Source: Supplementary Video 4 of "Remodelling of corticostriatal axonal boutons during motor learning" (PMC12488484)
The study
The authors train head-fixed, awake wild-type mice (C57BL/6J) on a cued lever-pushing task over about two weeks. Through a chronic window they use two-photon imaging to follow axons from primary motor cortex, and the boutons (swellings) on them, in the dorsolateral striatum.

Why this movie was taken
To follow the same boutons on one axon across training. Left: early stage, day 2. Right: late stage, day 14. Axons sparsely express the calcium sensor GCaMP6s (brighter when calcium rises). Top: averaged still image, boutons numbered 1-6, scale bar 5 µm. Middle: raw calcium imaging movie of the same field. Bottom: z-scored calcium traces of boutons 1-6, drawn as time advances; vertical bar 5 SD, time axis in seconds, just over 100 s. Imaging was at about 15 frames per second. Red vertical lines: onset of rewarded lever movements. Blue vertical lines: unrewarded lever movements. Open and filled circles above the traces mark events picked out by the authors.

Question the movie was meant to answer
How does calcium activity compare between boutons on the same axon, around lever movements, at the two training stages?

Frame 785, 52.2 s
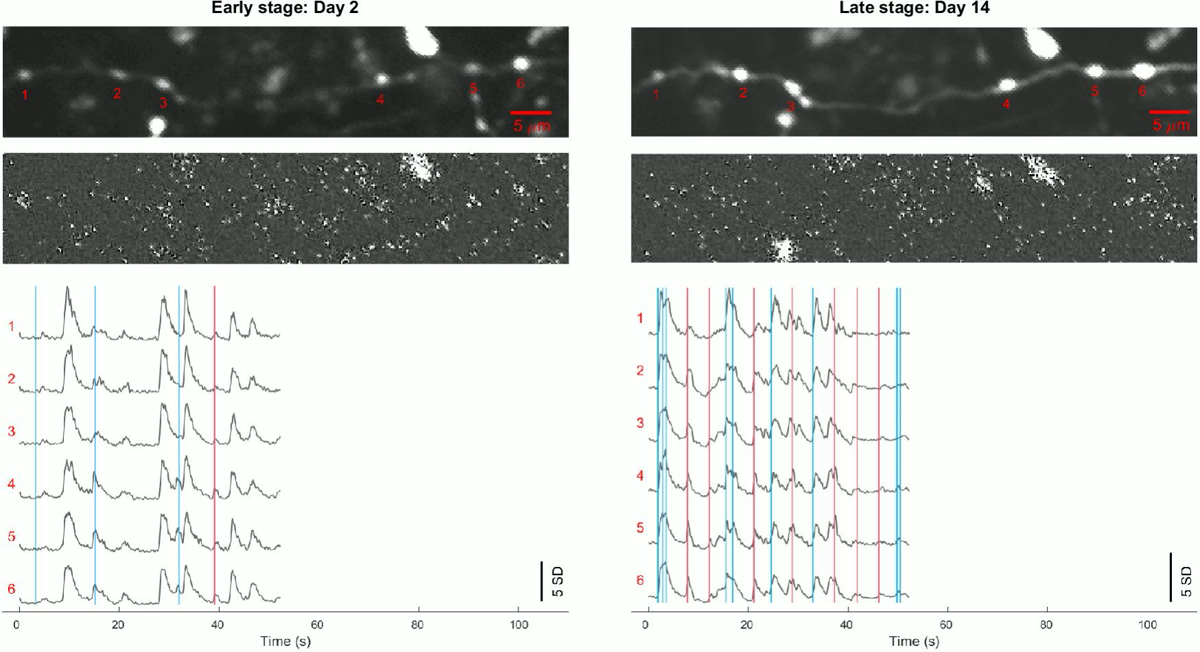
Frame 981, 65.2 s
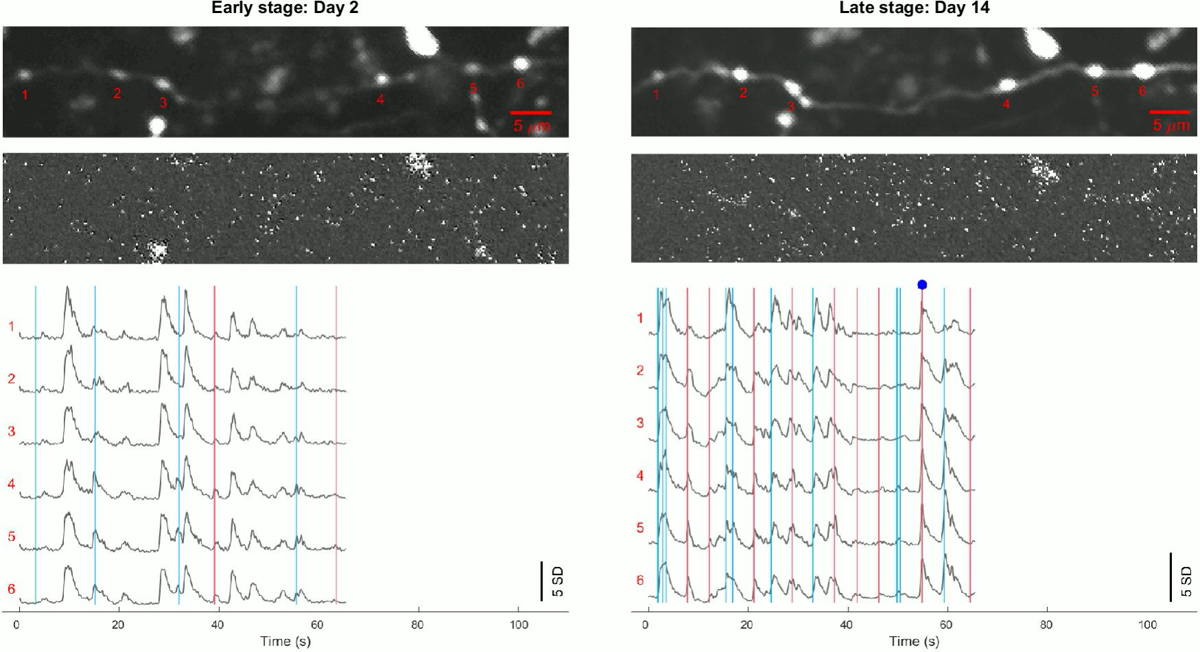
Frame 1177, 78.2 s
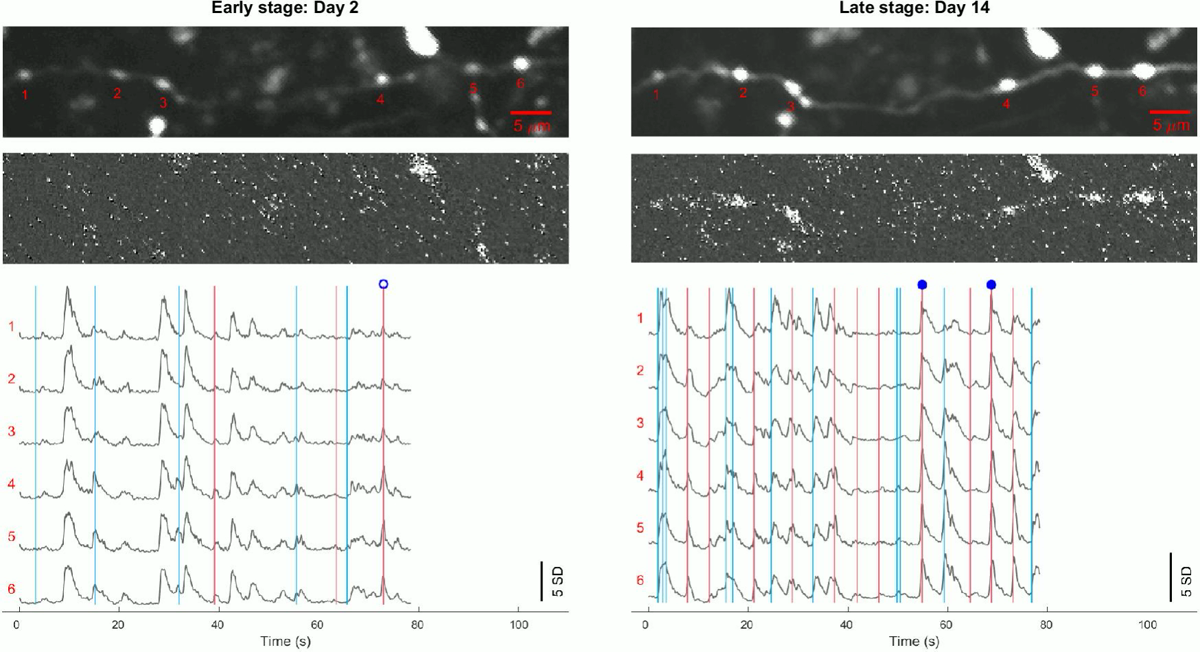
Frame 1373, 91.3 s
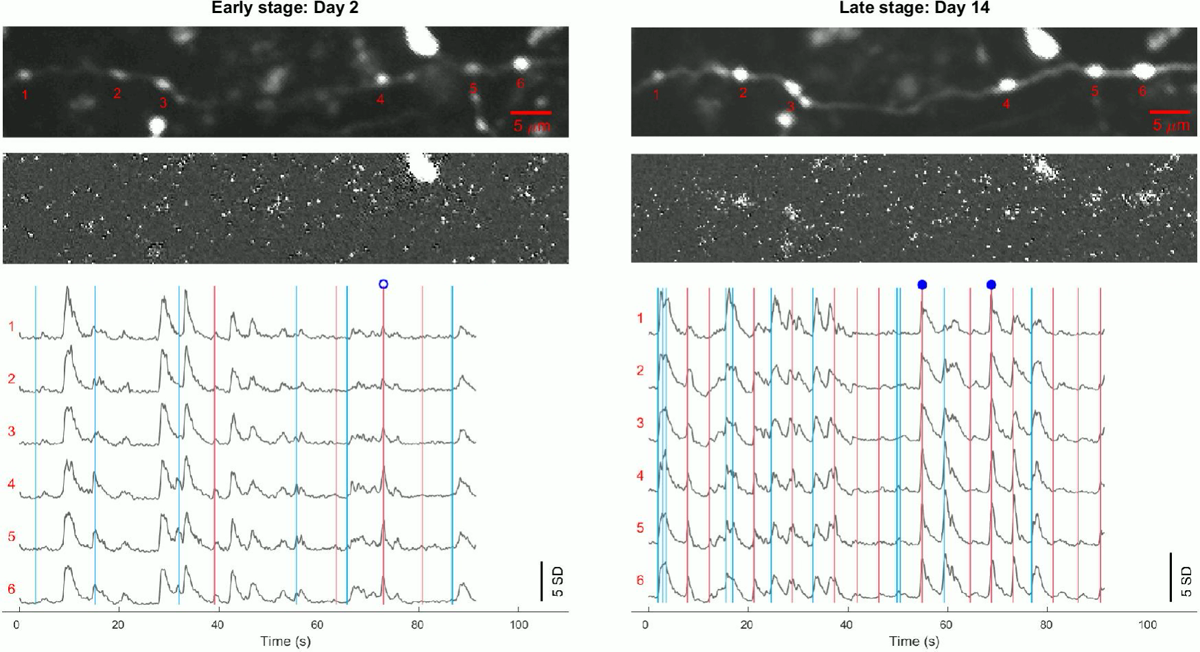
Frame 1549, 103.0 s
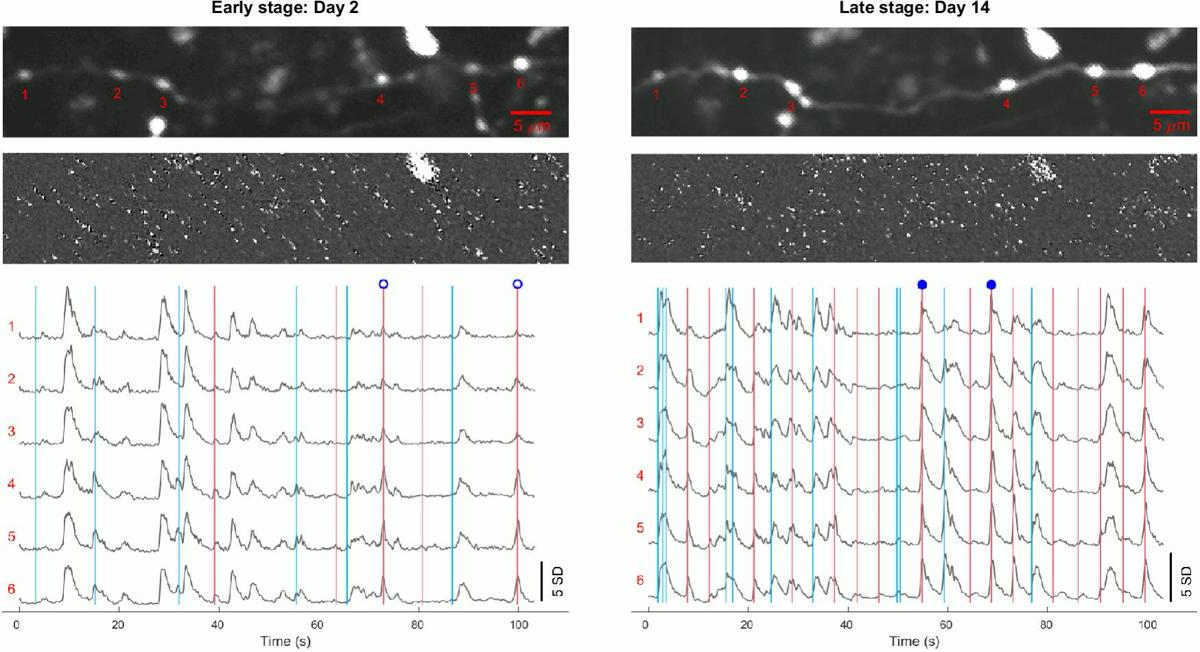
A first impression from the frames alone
Early in training, one stretch of the axon responds two to three times more than the other, only around some pushes. At the two circled rewarded pushes, boutons 4-6 peak sharply while 1-3 rise weakly. Smaller versions occur just before or at unrewarded pushes near 15 and 32 s. Transients without a marked push (about 10, 29, 43 and 47 s) are shared much more evenly. Boutons diverge as contiguous groups, not singly, which points to a stretch-level process such as a patch of neuromodulator or inhibition, or uneven conduction across the bare segment. On day 14 the groups match at the filled-circle pushes near 55 and 69 s. Caveats: the authors selected the circled events, and the segment between 3 and 4 is barely visible in the day 2 average, so the two stretches may lie at different depths and react differently to axial motion.

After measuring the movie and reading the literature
One axon's two stretches differ at lever pushes
In one mouse two days into training, three neighbouring swellings on one brain-cell axon lit up two to three times more than three others further along it at six lever pushes, yet both groups lit up about equally at most other times; slight tissue movement at pushes was also detected, so the cause is untested.

What cannot be tested comes first. There was no static dye and no manipulation, so cause is untested, and the only other axon I could measure (Video 3) does not show the two-block layout: distant bouton 1 responds with boutons 5 and 6. The claim is therefore about one axon.

On that axon, on day 2, 6 of 11 lever pushes came within a second of a measured calcium event. In all 6, boutons 4-6 rose 1.8 to 3.2 times more than 1-3, whether or not the push was rewarded. Ten of 12 other events were shared at ratios of 0.82 to 1.42; the two exceptions, 1.74 and 1.67, came shortly after pushes. None of 368 circular shifts of push times matched the contrast, though the sample is small. The raw panel shows the same difference, confined to the axon. Size alone does not explain it: events at 43 and 100 s have similar height and width in 4-6, but 1-3 reach 2.96 and 1.04 SD. A filter model flags 73 and 100 s, but not 15 or 55.7 s.

Motion needs more caution than I first gave it. Fitting the static background shows that its contrast does fall at pushes: to 0.64 on the right, 0.71 in the middle and 0.93 on the left, against 0.84, 1.06 and 1.03 at shared events. At silent pushes the left also falls, to 0.75. The loss is smallest on the left, where the calcium deficit lies, so simple defocus of boutons 1-3 is a poor explanation, and boutons 4-6 do not brighten at silent pushes. The axon and the background may lie at different depths, so I leave motion at about 20%. A second axon bundled with 4-6 remains possible.

On day 14 the groups match at the two circled pushes but not at several others (1.4-2.0). The pattern is then a gradient with bouton 1 lowest, and push-locking is weak (all pushes p 0.11, rewarded 0.04 uncorrected, unrewarded 0.79). A contiguous three-three split is one of ten, so it could arise by chance.

The source paper reports bouton-unique, movement-linked events on single axons, their decline with learning across thresholds, and possible receptor modulation. Its Fig. 3a appears to show this axon's end boutons with the same polarity. What remains is a spatial detail that I did not find analysed there: two neighbouring groups in this example, and a difference that outlasts early training at uncircled pushes. Local control of spike propagation in striatal dopamine axons is a known analogue.

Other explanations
1. Axial or fast motion at pushes: about 20%. New test: contrast of static background relative to quiet frames. Left field (boutons 1-3): push events 0.93±0.07, shared events 1.03±0.05, silent pushes 0.75±0.09. Middle: 0.71±0.08, 1.06±0.06, 0.84±0.10. Right (4-6): 0.64±0.07, 0.84±0.05, 0.62±0.09. So pushes do blur or shift the field, contrary to my weaker single-blob test (blob +0.2, null SD 1.4). Against it as the cause: at push events the loss is smallest on the left, where the calcium deficit is, and about 7% there against a roughly threefold signal difference; boutons 4-6 do not brighten at the silent 63.5 s push (1±4, 0±3, -2±5) and bouton 6 falls at 81 s (-15±5). The background may lie at another depth from the axon, so this does not exclude motion. Lateral shifts are about 1 px.
2. A second bundled axon contributing only at 4-6: about 15%. The two visible crossing neurites do not share the events (upper -2±3, -3±3; lower +24±11 at 73 s, -9±11 at 100 s), and 1-3 show small synchronous versions. Not excluded.
3. Indicator nonlinearity or kinetics: about 5%. Matched events and filter model argue against it at 73 and 100 s; it fits 15 and 55.7 s.
4. Light from the bright structure near 4-5: under 5%; weak or absent at 32 and 73 s.
5. Reward: not needed on day 2; unrewarded pushes at 15, 32 and 55.7 s also split.
6. Conduction across the gap: open; the day 2 gap shaft is too dim (B 0.3±0.4, 1.2±0.6).

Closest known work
Nearest: PMC12488484 (opened in passages), the source. Same: bouton-specific, movement-linked events on one axon, less with learning. Left as new: that in this example the boutons divide into two neighbouring groups, and that the contrast is still visible on day 14 at uncircled pushes. PMC11195117 (opened in passages), its preprint: 'localized additions or failures' at discrete boutons. PMC7462615 (opened in passages): GABA-A receptors on striatal dopamine axons limit spike propagation; other axon type, not in behaviour. PMC7541083, PMC10616905, PMC6617802 (abstracts only): compartmental activity in Drosophila Kenyon cells, bouton-to-bouton plasticity, review of sub-compartments.

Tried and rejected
Two trace digitisers jumped between baselines and were discarded. A smooth day 2 gradient in the raw panel (0.12, 0.24, 0.42 | 0.80, 0.69, 0.68) is doubtful because display clipping compresses bright boutons; unclipped traces give a step, so step versus gradient is not settled. My earlier statement that inactive structures do not change at pushes is withdrawn after a check. Reward specificity rejected on day 2. First Video 3 script failed, redone.

